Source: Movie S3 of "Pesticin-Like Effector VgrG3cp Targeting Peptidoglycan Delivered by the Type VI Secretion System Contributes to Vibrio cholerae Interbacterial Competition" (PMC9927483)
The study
The authors isolated an environmental Vibrio cholerae strain, E1, and study VgrG3cp, a candidate effector protein of its type VI secretion system with a predicted pesticin-like domain at its C-terminal end. They produce parts of it in Escherichia coli to test what it does to bacterial cells.

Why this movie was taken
It is a short movie chosen to highlight examples from the time-lapse experiments. E. coli BL21 cells carry an arabinose-inducible plasmid for TAT-VgrG3cpC, the C-terminal region fused to a signal that sends it to the periplasm. They sit on an LB agar pad with 0.2% L-arabinose (inducer) at 37°C. Grey is the transmitted-light image; green is DiBAC4(3), a voltage-dependent dye that enters depolarised cells and stains membranes. Single panel, 100x oil objective, one image every 30 s; the printed clock runs from 0 to about 12.5 min, and it is not stated how long after induction it starts. The yellow and green arrows mark examples chosen by the authors and stay fixed in the frame. Scale bar 5 µm.

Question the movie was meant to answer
What happens, if anything, to the shape, integrity and dye signal of individual cells while this protein is being produced?

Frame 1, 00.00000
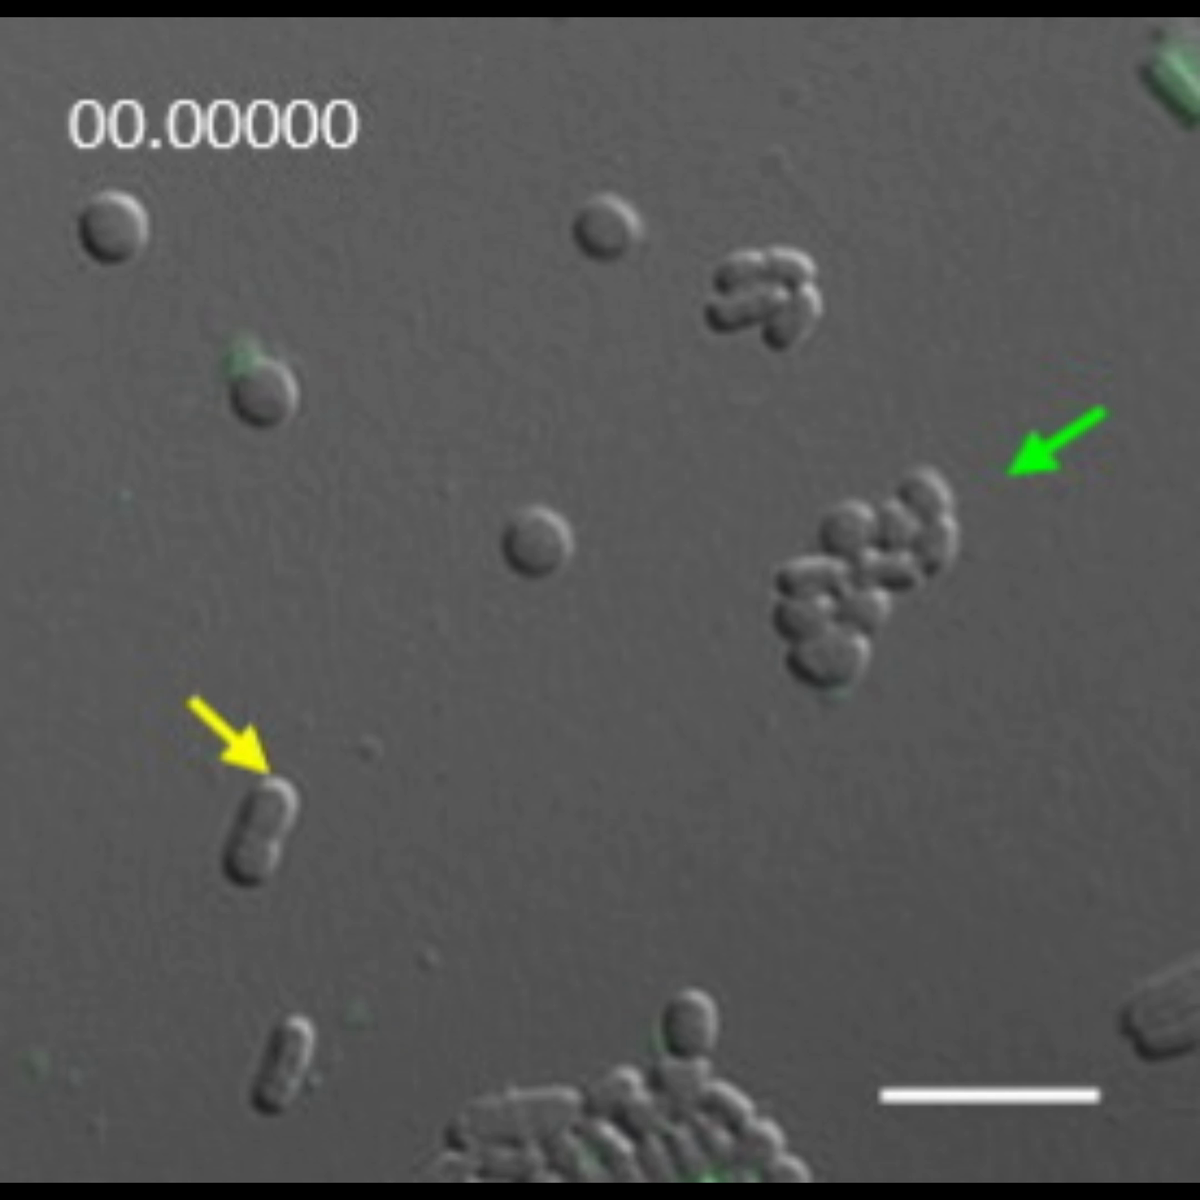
An E. coli cell keeps its rod shape because a thin peptidoglycan mesh in the periplasm, between the inner and outer membranes, resists turgor. Growth requires cutting and resealing that mesh in balance. Here arabinose drives production of VgrG3cpC, and its TAT signal should export it across the inner membrane to the wall. Pesticin is known to cleave the glycan strands of peptidoglycan, so a pesticin-like domain would be expected to weaken the wall, leaving the membranes to bear the pressure. DiBAC4(3) reports the consequence: polarised cells largely exclude this anionic dye, whereas depolarised cells take it up and their membranes stain.

The population is already mixed at clock zero. Several isolated cells are smooth spheres about 1.6 µm across, as expected if the wall no longer imposes a rod, and the cluster near the green arrow mixes rounded cells with short rods. The yellow-arrow cell is still a rod, pinched near its middle, probably at a division site. Most cells, spheres included, are dark for DiBAC4(3), so rounding has apparently not yet cost them their membrane potential. A cell at the field's edge is already stained, and one sphere bears a faint stained patch, possibly membrane material. Rounding thus predates the clock, and this frame alone cannot attribute it to the protein.

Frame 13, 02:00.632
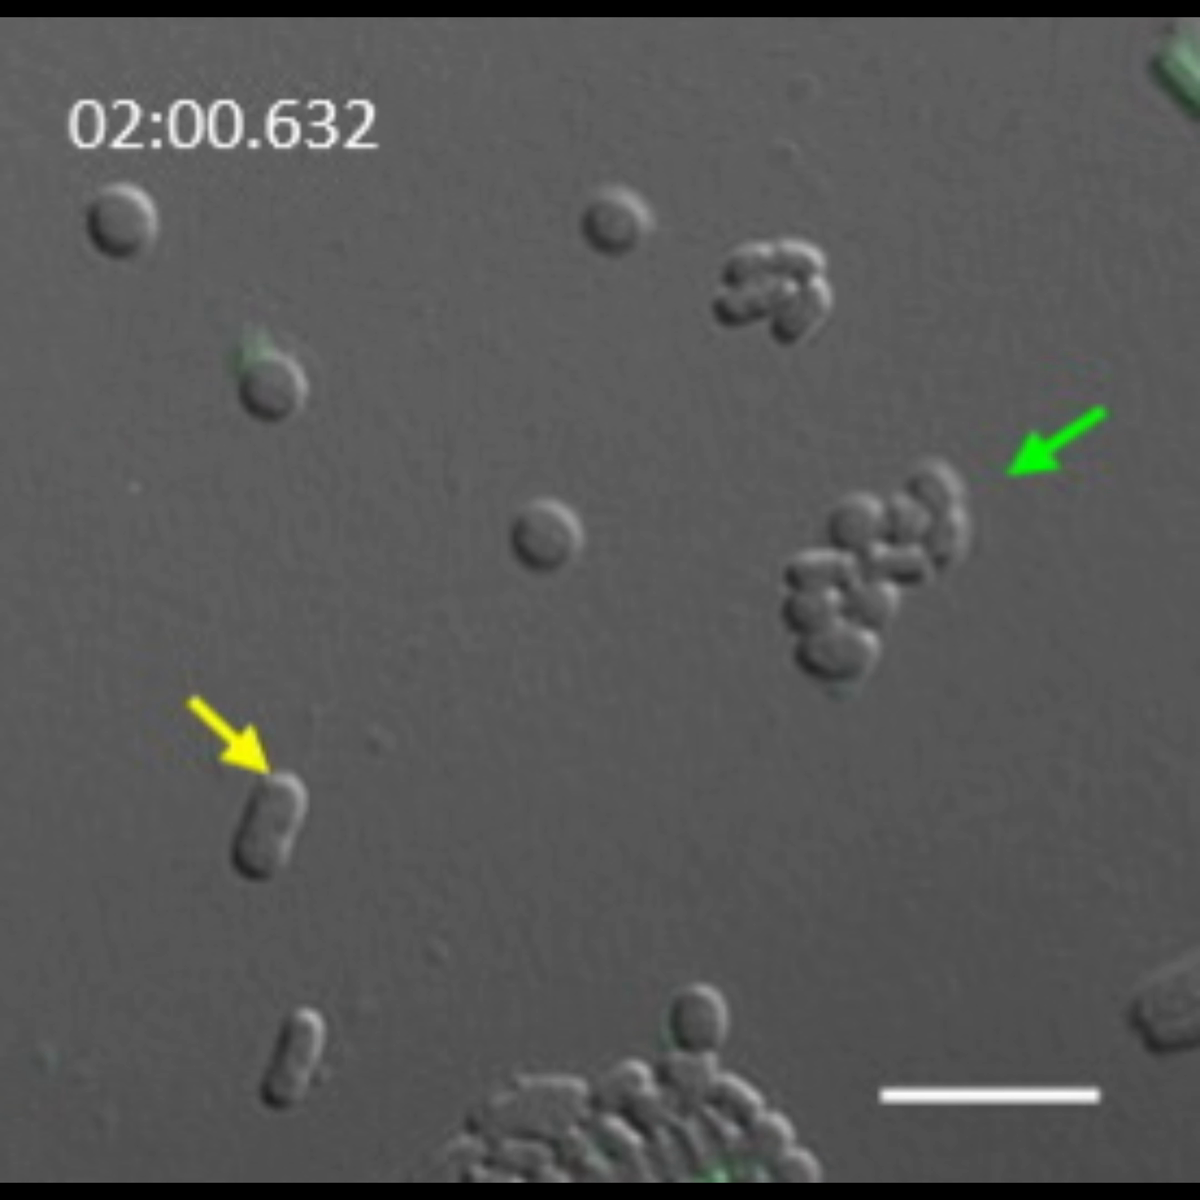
The wall is probably losing its hold on shape cell by cell, while the inner membranes stay sealed and energised. In the yellow-arrow cell, the waist has become shallower over these two minutes and the flanks straighter, with no obvious gain in length. A dividing cell would normally hold or deepen its constriction, because FtsZ-guided synthesis builds septal peptidoglycan inward. A waist that fills out instead suggests that turgor is pushing out an envelope too weak to keep it. The change is small, though, and a slight focus shift could contribute. If it continues, my earlier reading of the pinch as a division site could still hold, but as a division that is failing.

The paired cells nearest the green arrow have begun to swell: the free edge of the outermost one has moved out by roughly 0.1 µm, and both edges have lost some relief, as expected if the bodies are taking up water. The isolated spheres keep their size to within 1–2% and stay dark for DiBAC4(3), and no cell lyses or newly stains. Rounded cells can therefore contain their turgor and stay polarised for at least this long, so shape loss and depolarisation are separable steps.

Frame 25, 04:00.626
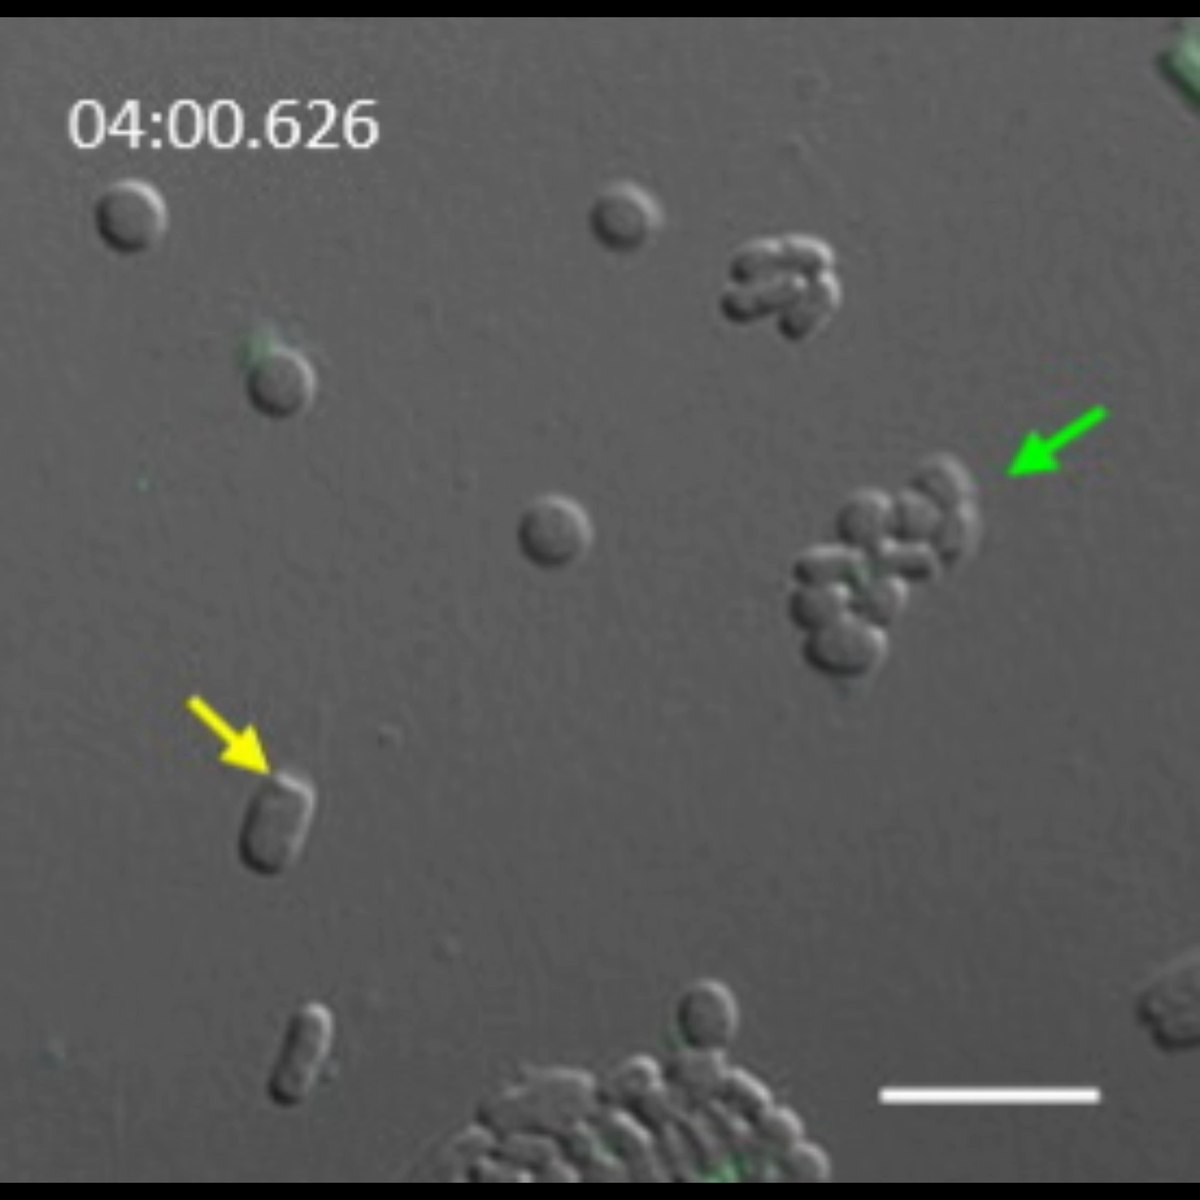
The yellow-arrow cell is losing its rod shape while keeping its contents. It is about a tenth broader than at the start and slightly shorter, its waist is almost gone and its ends are blunt and boxy. Normal growth would lengthen a rod at nearly constant width, so widening at the expense of length fits turgor rounding out a wall that no longer resists hoop stress. Glycan-strand cleavage by VgrG3cpC would do this, as would any other block on wall repair. The nearby rod does what normal growth predicts, lengthening by about 4% with no measurable widening, which makes a focus shift an unlikely explanation and strengthens the earlier reading of a failing constriction. Why that rod is spared is unclear; differences in induction or export are possible.

The widening cell stays dark for DiBAC4(3), so its inner membrane apparently remains polarised as it deforms. The green-arrow pair keeps swelling slowly and its edges are paler than at the start, still without dye entry. The isolated spheres change by no more than about 2% in diameter. Within that cluster, a faint stained spot appears between cells, too weak and brief so far to count as depolarisation.

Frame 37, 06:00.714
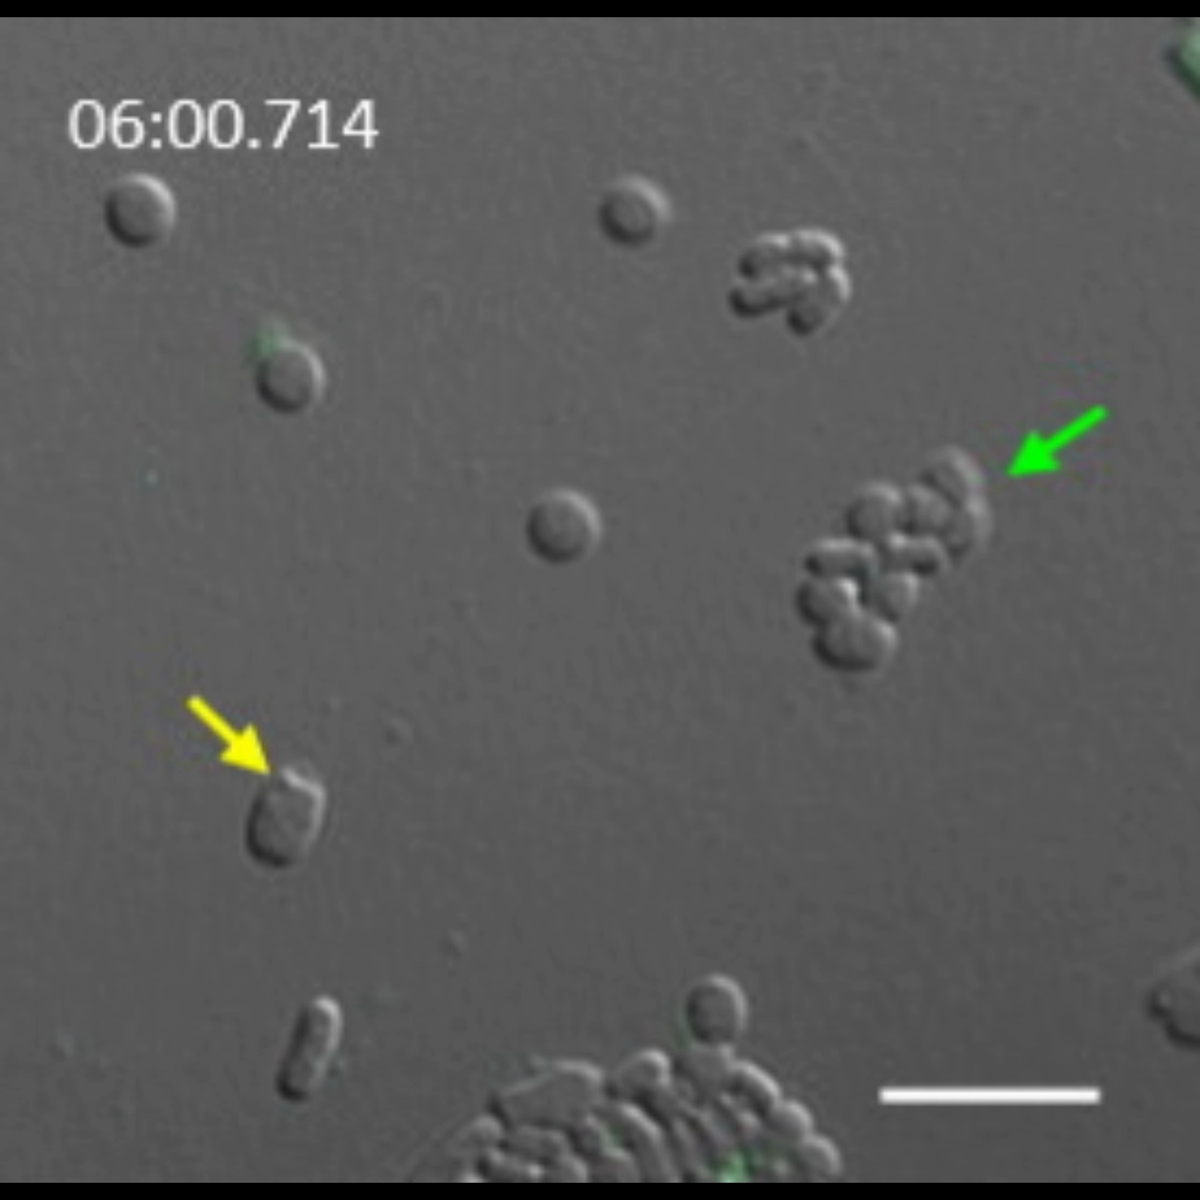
The yellow-arrow cell goes on trading length for width, and its wall is still giving way gradually rather than rupturing. The deformation is now uneven: the dense body is notched at the end nearest the arrow, while the opposite end is smoothly rounded. A faint, low-contrast dome spans the notch and reaches about a quarter of a micrometre beyond the dense edge, roughly where the rounded pole used to be. The pole's outline has therefore not simply caved in. Probably the outer envelope has parted from the cell body there, leaving a wide, dilute periplasmic pocket, though an outer-membrane bleb would look similar. Without separate membrane or wall labels, the dome's layers cannot be identified, and a stiff remnant of wall, perhaps at the old pole, where peptidoglycan is known to turn over slowly, could still be holding the corners.

The cell remains dark for DiBAC4(3), so it has apparently kept its membrane potential through this distortion. The green-arrow pair continues to creep outward and stays pale but unstained, so it is swelling while its membranes still exclude dye. The nearby rod stays slender. The isolated spheres are at most 2–3% wider than at the start, and the stained patch beside one of them does not spread into its body. The faint spot in the green-arrow cluster has faded without any cell staining, so it did not herald depolarisation there.

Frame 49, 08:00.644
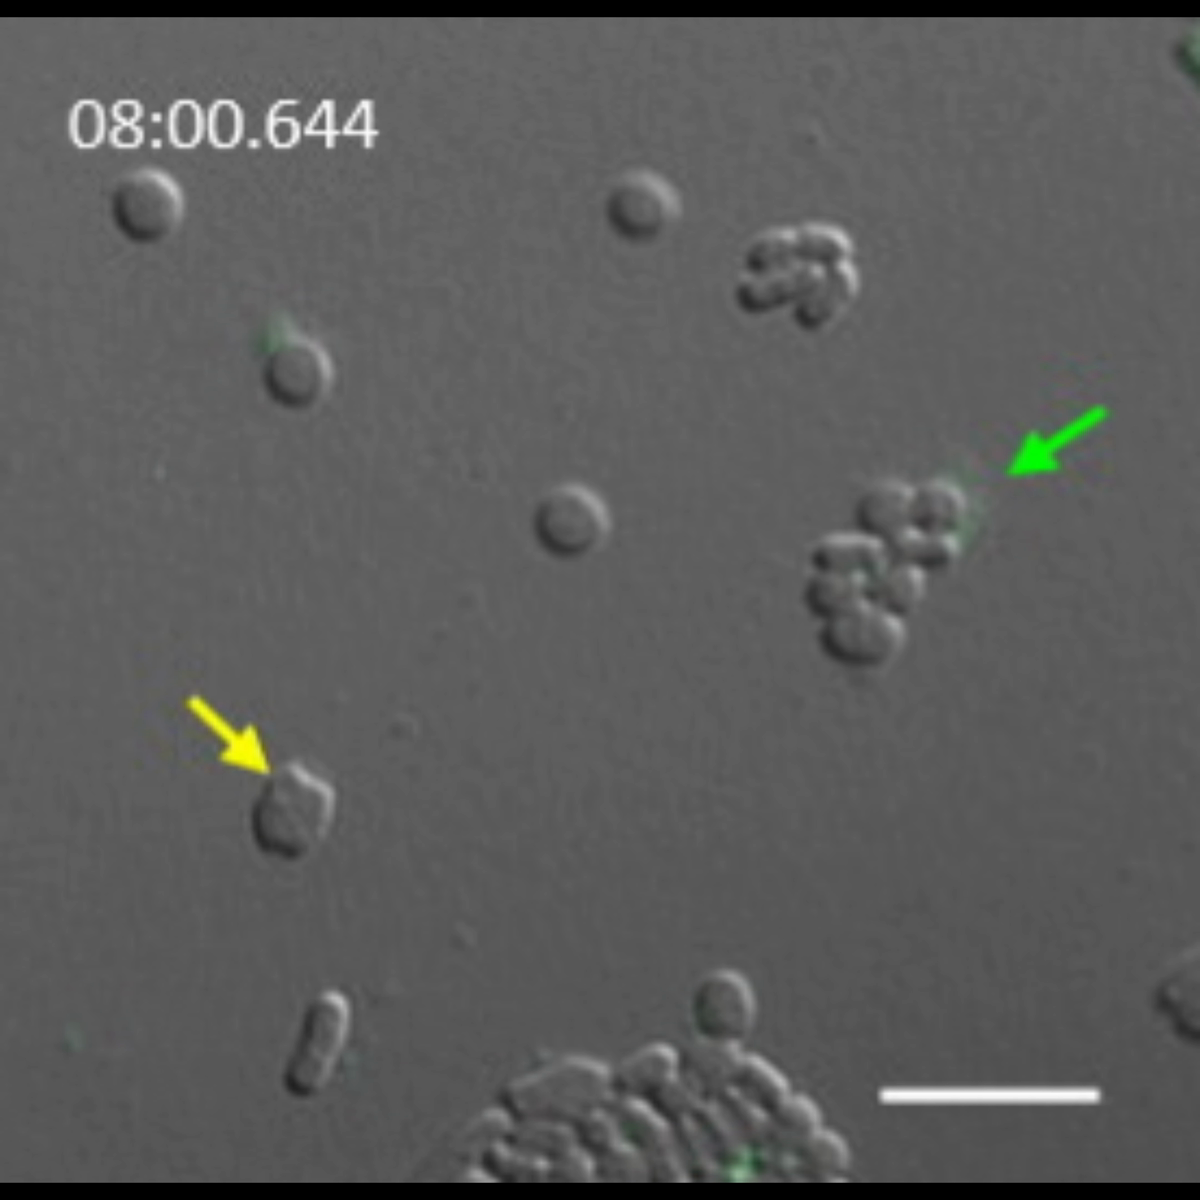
The paired cells nearest the green arrow have lysed, the first outright rupture in this movie. The end was abrupt but the approach was not: their free edges had moved outward and lost relief from the first minutes, as expected if the cells swelled and their cytoplasm thinned, lowering its refractive index. At 07:00 the outermost cell was at its palest, and by 07:30 both bodies were gone, leaving a faint DiBAC4(3)-stained haze, probably membrane remnants with no potential left to exclude the dye. A wall cut beyond repair would end this way; in E. coli with wall synthesis blocked by a β-lactam, bulges likewise swell for minutes before explosive lysis (PMC8372035). The pair showed no staining in the last image before collapse, so rupture probably caused the dye signal, although depolarisation lasting less than the 30 s between images would be missed.

The touching neighbours survive and stay mostly dark, so each cell fails on its own schedule. The yellow-arrow cell is now nearly as wide as long and still dark; the dome over its notch has become fainter, and its opposite end is now slightly dented too, so the uneven support is not confined to one pole. A broad cell at the edge of the packed colony has meanwhile changed from a stepped to a domed outline, a similar filling-out. The slender rod, about 6–7% longer than at the start, still grows without widening, and three of the isolated spheres have widened by about 3%.

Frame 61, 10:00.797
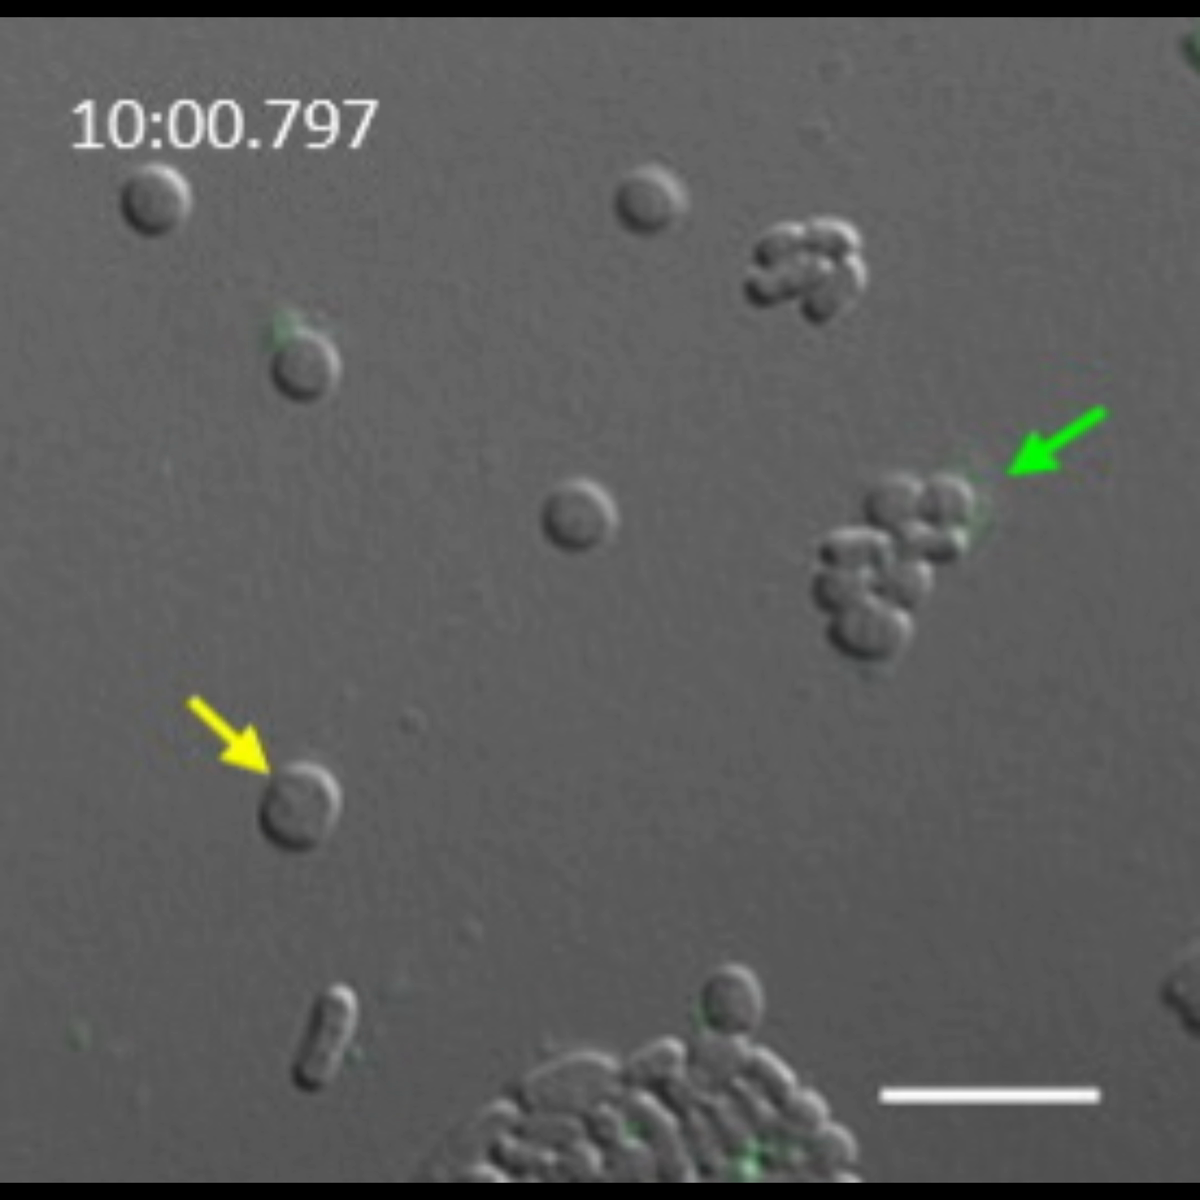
The yellow-arrow cell has completed its conversion from rod to near-sphere. Its dents filled in by about 09:00 and the remaining corners smoothed within roughly another minute, leaving an even, slightly oval outline about 1.8 by 2 µm, a little larger than the isolated spheres. Turgor inside an envelope with little directional stiffness would produce this shape. The notch was therefore temporary: the dense body has filled out at that end and the faint dome no longer stands out, as if the cell had expanded back into the pocket, though a stiff remnant of wall that finally yielded could have contributed. Loss of the last local restraint did not cause lysis, and the cell remains dark for DiBAC4(3), so its inner membrane is probably still sealed and polarised.

The isolated spheres stay smooth and unstained, consistent with this being the route by which they formed, and three of them are now about 3–4% wider than at clock zero, so rounding has probably not stopped growth. Near the green arrow, faint stained remnants persist and the neighbours have not followed the lysed pair. The slender rod is 8–9% longer than at the start at the same width: its wall still directs growth along the axis, so it is spared rather than arrested, perhaps because it makes or exports little of the protein, but this is a guess.

